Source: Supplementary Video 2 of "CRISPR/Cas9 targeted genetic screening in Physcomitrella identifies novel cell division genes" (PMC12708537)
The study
The authors picked uncharacterised genes co-expressed with known mitotic genes, mutated them with CRISPR/Cas9, and filmed dividing cells of selected lines. CYR1 and CYR2 are the two members of one such gene family.

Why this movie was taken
To follow division in live apical caulonemal cells with altered CYR genes. Two different cells are shown side by side, and the colours differ between panels. Left: cyr1cyr2 #2, a line with frameshift mutations in both genes; GFP-tubulin (microtubules) is green, histone H2B-RFP (chromosomes) is magenta. Right: a line overexpressing CYR1-Citrine (green) from a rice actin promoter, with mCherry-tubulin (microtubules) in magenta; there is no chromosome marker. Images were taken every 2 min as a Z-stack (5 µm in 2.5 µm steps), with the best focal plane shown. The printed clock runs from 0 to 102 min. Scale bar 10 µm. White arrows, where present, were added by the authors.

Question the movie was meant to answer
How are microtubule arrays organised over time as a cell divides without functional CYR1 and CYR2, or with extra CYR1-Citrine, and where is CYR1-Citrine?

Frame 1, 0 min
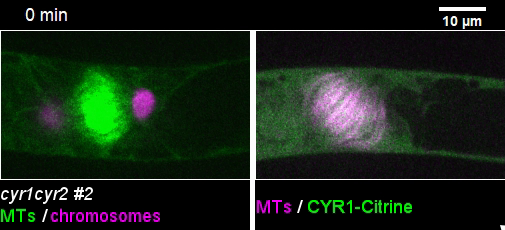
The moss filament grows from its tip cell, the apical caulonemal cell, which divides repeatedly across its length. In normal moss division, a spindle without centrosomes separates the chromosomes. Two opposing microtubule sets then form a phragmoplast between the daughter nuclei, guiding vesicles to a midplane where they fuse into a cell plate. The phragmoplast usually expands outward as its inner microtubules disassemble, until the plate meets the side walls. The movie asks whether losing both CYR proteins, or adding extra CYR1, alters this sequence; with no wild-type cell alongside, it cannot by itself settle what is abnormal.

The cyr1cyr2 cell has already separated its chromosomes and is in telophase. Two compact H2B masses flank a dense tubulin array, consistent with a phragmoplast, that has not clearly reached both side walls; the fainter mass is probably out of focus. Chromosome separation and array assembly can therefore occur in this mutant. Saturated tubulin signal hides any midzone gap.

The overexpressing cell holds a tilted array of roughly parallel microtubule bundles, probably an early phragmoplast, though without a chromosome marker a spindle remains possible. CYR1-Citrine fills the cytoplasm, is absent from the vacuole, and overlaps the array; specific microtubule binding is not yet established.

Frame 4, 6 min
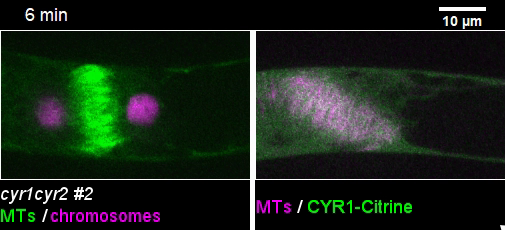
Both cells are now expanding their phragmoplasts toward the side walls, the step that carries cell-plate building out from the centre. In the cyr1cyr2 cell, the array begins with its densest tubulin in the core, then lengthens across the cell until it lies at or very near both walls by 6 min. The core has thinned while the margins have become brightest, consistent with microtubules being lost inside and assembled at the leading edge. The H2B masses have grown larger and rounder, suggesting chromatin decondensation as daughter nuclei re-form, although focus also affects the fainter one. Outward expansion can therefore proceed without functional CYR1 and CYR2.

In the overexpressing cell, the array spreads sideways to its bundles into a long oblique band, making the spindle alternative unlikely. Oblique cross-walls are common in caulonemata, so the tilt alone is not a defect. CYR1-Citrine still overlaps the array without a distinct midzone band, leaving specific binding unresolved. The plate itself is unlabelled in both cells.

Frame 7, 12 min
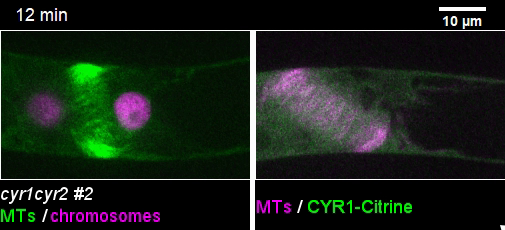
Both cells are turning a filled phragmoplast into one concentrated at its outer edge. In the cyr1cyr2 cell, the core loses most of its microtubules within about 6 min, leaving dense clusters against the two side walls. These are probably a section through a ring, where remaining microtubules would deliver vesicles to the plate's growing rim. The lagging margins show that clearance from the centre outward still works without functional CYR proteins. The daughter nuclei keep enlarging, and the sharper one develops an H2B-poor patch, probably a nucleolus re-forming.

In the overexpressing cell, tubulin brightens at both ends of the oblique array by 10–12 min, while parallel bundles persist between them. This lesser clearance could reflect a different stage or label, so it is not evidence of a CYR1 effect. CYR1-Citrine does not obviously concentrate with tubulin at those margins, which weakens the case for CYR1 simply binding microtubules; its overlap may be largely cytoplasmic.

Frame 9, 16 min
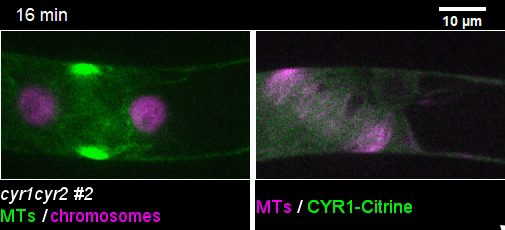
Both phragmoplasts are completing the outward shift, keeping microtubules where the plate meets the side walls and dismantling them elsewhere. In the cyr1cyr2 cell, the remaining core bundles disappear and the marginal clusters shrink into compact lenses pressed against the walls. The array has nowhere left to expand, so this probably marks the final stage of plate attachment, though the unlabelled plate cannot confirm fusion.

The mutant's daughter nuclei have also moved apart, from roughly 18 to 23 µm between centres, while staying round. Faint microtubules now run through the cytoplasm between them, some from the lower cluster toward the vacuole-side nucleus. In moss, minus-end-directed KCH kinesins help position nuclei (PMC8298521), so such tracks could contribute, but this movie does not test that.

The overexpressing cell now opens gaps in its central bundles while its margins stay bright. Core clearance is therefore proceeding with extra CYR1, favouring a stage difference over a block. CYR1-Citrine remains diffuse, with no clear enrichment at those margins.

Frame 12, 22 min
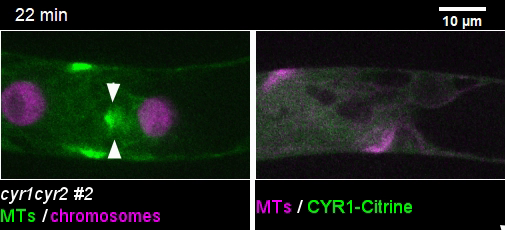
The cyr1cyr2 cell gathers microtubules into a new cytoplasmic focus while its phragmoplast finishes dismantling. A small tubulin spot appears at 20 min and grows by 22 min into a cluster flagged by the authors, with its dense edge toward the division plane and a hazy fan toward the nucleus beside the large vacuole. It sits about 5 µm off the plane, inside one daughter, and arose after the core had cleared, so it is probably not a phragmoplast remnant. Local nucleation or motors pulling existing tracks together could produce it; a structure entering the focal plane is another possibility. Whether CYR loss causes it remains open. The daughter nuclei continue to enlarge and separate, from about 23 to 28 µm.

The overexpressing cell loses its central bundles, leaving thin marginal crescents, and shows no comparable focus. A round, thinly rimmed body about 8 µm across, poorer in tubulin and CYR1-Citrine than the cytoplasm, moves about 7 µm away from the phragmoplast along one side wall, into the edge of the large vacuole. Its size, timing and path suggest the vacuole-side daughter nucleus. CYR1-Citrine stays diffuse.

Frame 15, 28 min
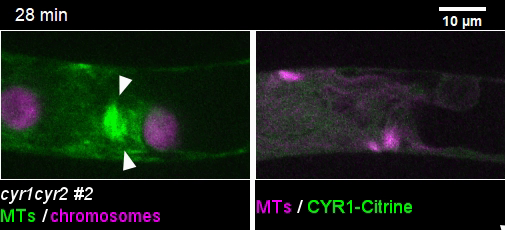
The cyr1cyr2 cell is building a second, substantial microtubule array in one daughter while its original phragmoplast finishes dismantling. The small focus widens through successive frames into a curved band about 8 µm across, then thickens, with fainter fibres reaching toward the nearby nucleus. The two wall-side clusters fade steadily, so tubulin freed there could feed the new growth, though this is a guess. Sustained growth beside a nucleus that stays in view favours assembly or recruitment over drift into focus. No midzone gap is resolved, so the band cannot be called a second phragmoplast. The nuclei separate more slowly now, reaching about 30 µm.

The overexpressing cell's lower crescent breaks in two, and one part rounds up just inside the wall. That cluster apparently derives from the phragmoplast margin, unlike the mutant's separate focus. Its probable vacuole-side nucleus, the round rimmed body, travels about 6 µm farther and bulges into the large vacuole, with wavy microtubules filling the cytoplasm behind it. These long microtubules suggest a return toward interphase. CYR1-Citrine stays diffuse and does not clearly mark either cluster.

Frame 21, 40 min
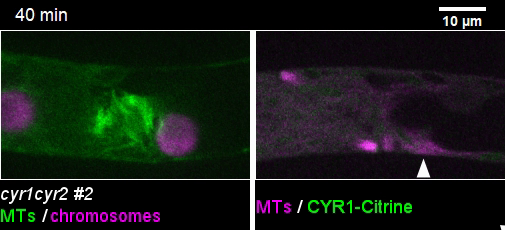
The cyr1cyr2 cell turns its extra array into two opposed microtubule masses, then begins to lose that order. The fan beside the nucleus thickens until, at 32–36 min, a thinner gap that the authors flag at 32–34 min separates it from the original band. That resembles a phragmoplast. However, the array lies to one side of a single intact daughter nucleus, does not reach the side walls, and by 36 min is densest at its outer edges. By 40 min the plane-side mass has shrunk and irregular bundles fill the rest. The round, uncondensed nucleus argues against a new mitosis. The nuclei are now about 35 µm apart; whether the array helps push them is a guess.

The overexpressing cell keeps wall-side clusters, though all of them dim. Its probable nucleus pauses after 30 min at the far wall of the vacuole profile. By 38–40 min tubulin gathers off the plane (flagged) at the opposite wall, roughly 15 µm from that nucleus. An off-plane gathering is thus not unique to the mutant, but this one is more diffuse, does not abut the nucleus and shows no clear CYR1-Citrine enrichment.

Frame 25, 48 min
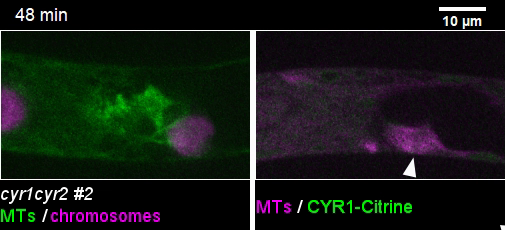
The cyr1cyr2 cell is dismantling its extra array. The two opposed microtubule masses first merge into an arch reaching the nearby nucleus at 42–44 min, then dim and separate into two ragged patches by 48 min. The array has therefore lost its phragmoplast-like order without spreading to the side walls, and no plate marker shows whether it built anything. The nucleus moves about 3 µm farther from the division plane, leaving most of the array behind, though thin bundles still end at its surface. They could transmit force or simply trail it; continued movement as the array decays makes pushing by the whole mass less likely.

The overexpressing cell instead consolidates its off-plane tubulin into a compact body roughly 10 µm wide between wall and vacuole, while its wall-side clusters fade. Freed tubulin may supply it. CYR1-Citrine shows no matching rise, so thicker cytoplasm alone is an unlikely explanation. The probable nucleus resumes its movement along the opposite wall and leaves the field by about 48 min, so the body grows in cytoplasm that this nucleus is leaving rather than around it.

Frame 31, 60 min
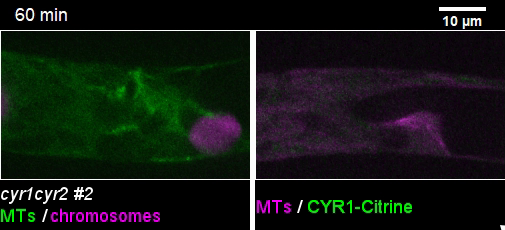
Both cells are breaking up their off-plane microtubule gatherings and replacing them with looser bundles, consistent with a return to an interphase-like cytoskeleton. In the cyr1cyr2 cell, the two ragged patches loosen from about 52 min into a branched network around dark, probably vacuolar spaces, while bundles sharpen along the side walls. The vacuole-side nucleus moves about 5 µm farther from the plane and its sister largely leaves the field the opposite way. Strands still connect the network to the trailing side of the nucleus, but most of the network stays behind. This further weakens the idea that the whole mass pushes the nucleus, while motor transport along individual tracks remains possible.

The overexpressing cell loses its last lower wall-side cluster by about 52 min, as its tubulin body peaks. The body then widens and dims, and hollows from 56 min, leaving bundles along its vacuole-facing edges around a dark space. That space is probably a small vacuole, because the likely nucleus has already left along the opposite wall. CYR1-Citrine marks neither the body nor its remnants, so the gathering's rise and fall occurs without visible CYR1 recruitment.

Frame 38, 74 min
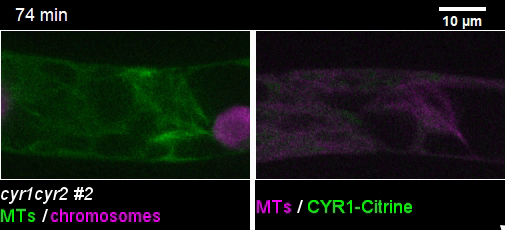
The cyr1cyr2 cell is remodelling the remains of its extra array into an interphase-like network while it continues to move the vacuole-side nucleus away from the division plane. That nucleus travels about 5 µm, faster before 68 min than after 70. Meanwhile, loose patches resolve into cytoplasmic strands between vacuolar spaces, with bundles converging on its trailing side. One bundle thickens as movement slows. Such links could carry motors or steady the nucleus, but they could also simply be drawn out behind it; loss of CYR has not stopped migration either way.

The overexpressing cell loosens its compact remnant into a broad fan that reaches the opposite wall by about 70 min, bridging what looked like open vacuole. The hollow beneath enlarges, and a second dark space appears across a thin strand, so the vacuole is probably being remodelled into chambers separated by cytoplasmic strands. Long bundles fill the cytoplasm behind. CYR1-Citrine stays faint and diffuse, without following the fan, so this reorganisation also proceeds without visible CYR1 recruitment.

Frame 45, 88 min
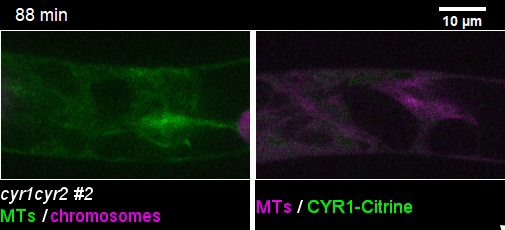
The cyr1cyr2 cell keeps moving its vacuole-side nucleus away while reducing the visible trailing links to one main microtubule bundle. The oblique strand at the vacuole edge loses contact with the nucleus and shortens, nearly gone by 88 min. The axial bundle stays attached and draws out to roughly 10 µm, its base a dense tangle that holds its place. The nucleus moves about 5 µm, nearly pausing at 80–84 min and then speeding up as the bundle lengthens. That weakens my idea that this bundle steadies the nucleus; it may be a motor track or a trailing tether, and motors are not visible here.

The overexpressing cell narrows its fan to a band that pulls back from the upper side wall at about 80–82 min, then spreads onto it again by 86–88 min, while the band's other tip lifts off the lower wall. The band arches over a rounded dark space, and the larger hollow stretches obliquely; both match the vacuole in darkness and are most likely vacuolar. CYR1-Citrine stays faint without marking the band. The brightest patches near the walls could be autofluorescent chloroplasts, which appear in such images of moss (PMC6433463).

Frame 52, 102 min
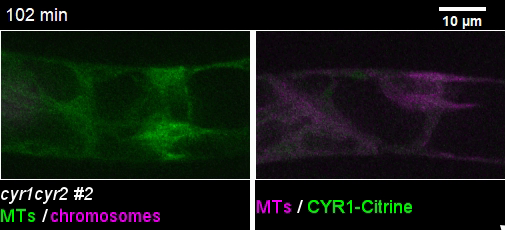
The cyr1cyr2 cell ends the movie with its vacuole-side nucleus gone from view after about 94 min and the trailing bundle decaying behind it. The bundle fades and tapers by 102 min, as a microtubule track or tether no longer maintained might. Its base persists, while other tubulin gathers at the opposite side wall, joined by a thin strand across clearing vacuolar space. A tubulin-containing strand now spans the cell between the two wall sites where the phragmoplast margins ended, probably cytoplasm along a new cross-wall. Faint H2B haze strengthens on the other side, so the sister nucleus has probably drifted back toward the field or the focal plane.

The overexpressing cell draws its band toward one side wall and splits it into bundles around a paler centre. The rounded space beneath loses its thin outer boundary by about 100 min and opens into the large vacuole. An oblique strand likewise joins its former phragmoplast margins. CYR1-Citrine remains faint and diffuse.

Both cells thus clear their phragmoplasts yet retain off-plane microtubules; without a wild-type cell, neither pattern can be assigned to CYR dosage.

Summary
Each moss cell builds a phragmoplast, a two-sided microtubule array thought to guide vesicles into a new cell plate, and expands it outward while dismantling its core. The cyr1cyr2 cell starts with separated chromosomes, reaches the side walls by about 6 min and keeps only wall-side clusters by 16 min, as its daughter nuclei enlarge and move apart. It then assembles a second array in the vacuole-side daughter: a focus at 20–22 min, a band at 28 min and two opposed masses at 32–36 min. These break into patches by 48 min and a loose network by 60 min, while the nucleus keeps migrating until it leaves view after about 94 min.

The overexpressing cell expands an oblique phragmoplast and clears its core by about 22 min. Its probable vacuole-side nucleus, a round unlabelled body, travels about 15 µm between 16 and 30 min and leaves view by 48 min. Tubulin gathers off the plane from 38–40 min, peaks as a compact body near 52 min, then loosens and is reshaped to the end. CYR1-Citrine stays diffuse in the cytoplasm and grows fainter.

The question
The movie answers this partly. Both cells expand and clear a phragmoplast (0–22 min), so those steps do not strictly require functional CYR1 and CYR2 and are not blocked by extra CYR1. Both then form microtubule gatherings away from the division plane. The mutant's becomes phragmoplast-like beside a single, uncondensed nucleus (32–36 min); the overexpressor's is one compact body across the cell from the probable nucleus (40–60 min). CYR1-Citrine is cytoplasmic and excluded from vacuoles. Its early signal over the phragmoplast does not establish binding, because free Citrine in the companion Supplementary Video 3 accumulates there similarly. The CYR1-Citrine cell in that video does show a thin midzone line in the early phragmoplast; none is clear here, perhaps because expansion was already under way. No enrichment is clear on the margins (10–16 min) or the gathering (40–60 min). With one cell per line, different labels and no wild type, this movie cannot attribute the gatherings to CYR dosage. Spindle assembly precedes the recording.

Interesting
First, both cells form the off-plane gathering in the large-vacuole daughter. Comparable compact gatherings are not seen in the three tagged cells of Supplementary Video 3, followed for about 12–28 min after core clearance, which favours a CYR effect but is a small, shorter sample. I am sure of the location, unsure of the meaning. Filming wild type for as long, with EB1 for polarity and FM4-64 for membrane delivery, would test misdirected phragmoplast assembly.

Second, CYR1-Citrine dims to about half by 36 min and a third by 60 min, then levels off, although a rice actin promoter should not switch it off after mitosis. In Supplementary Video 3, CYR1-Citrine loses about a third over 44 min and free Citrine about a quarter, so bleaching could explain much of this; degradation on mitotic exit remains possible. Non-dividing cells under identical exposure and a proteasome inhibitor would separate these.

Third, late tubulin-containing strands in both cells join the sites where the phragmoplast margins met the walls: transverse in the mutant, oblique in the overexpressor. They probably line a new cross-wall, suggesting completed plates here, although Supplementary Video 1 reports cytokinesis failure in both cyr1cyr2 lines. A wall dye or FM4-64 would show whether these walls are continuous.

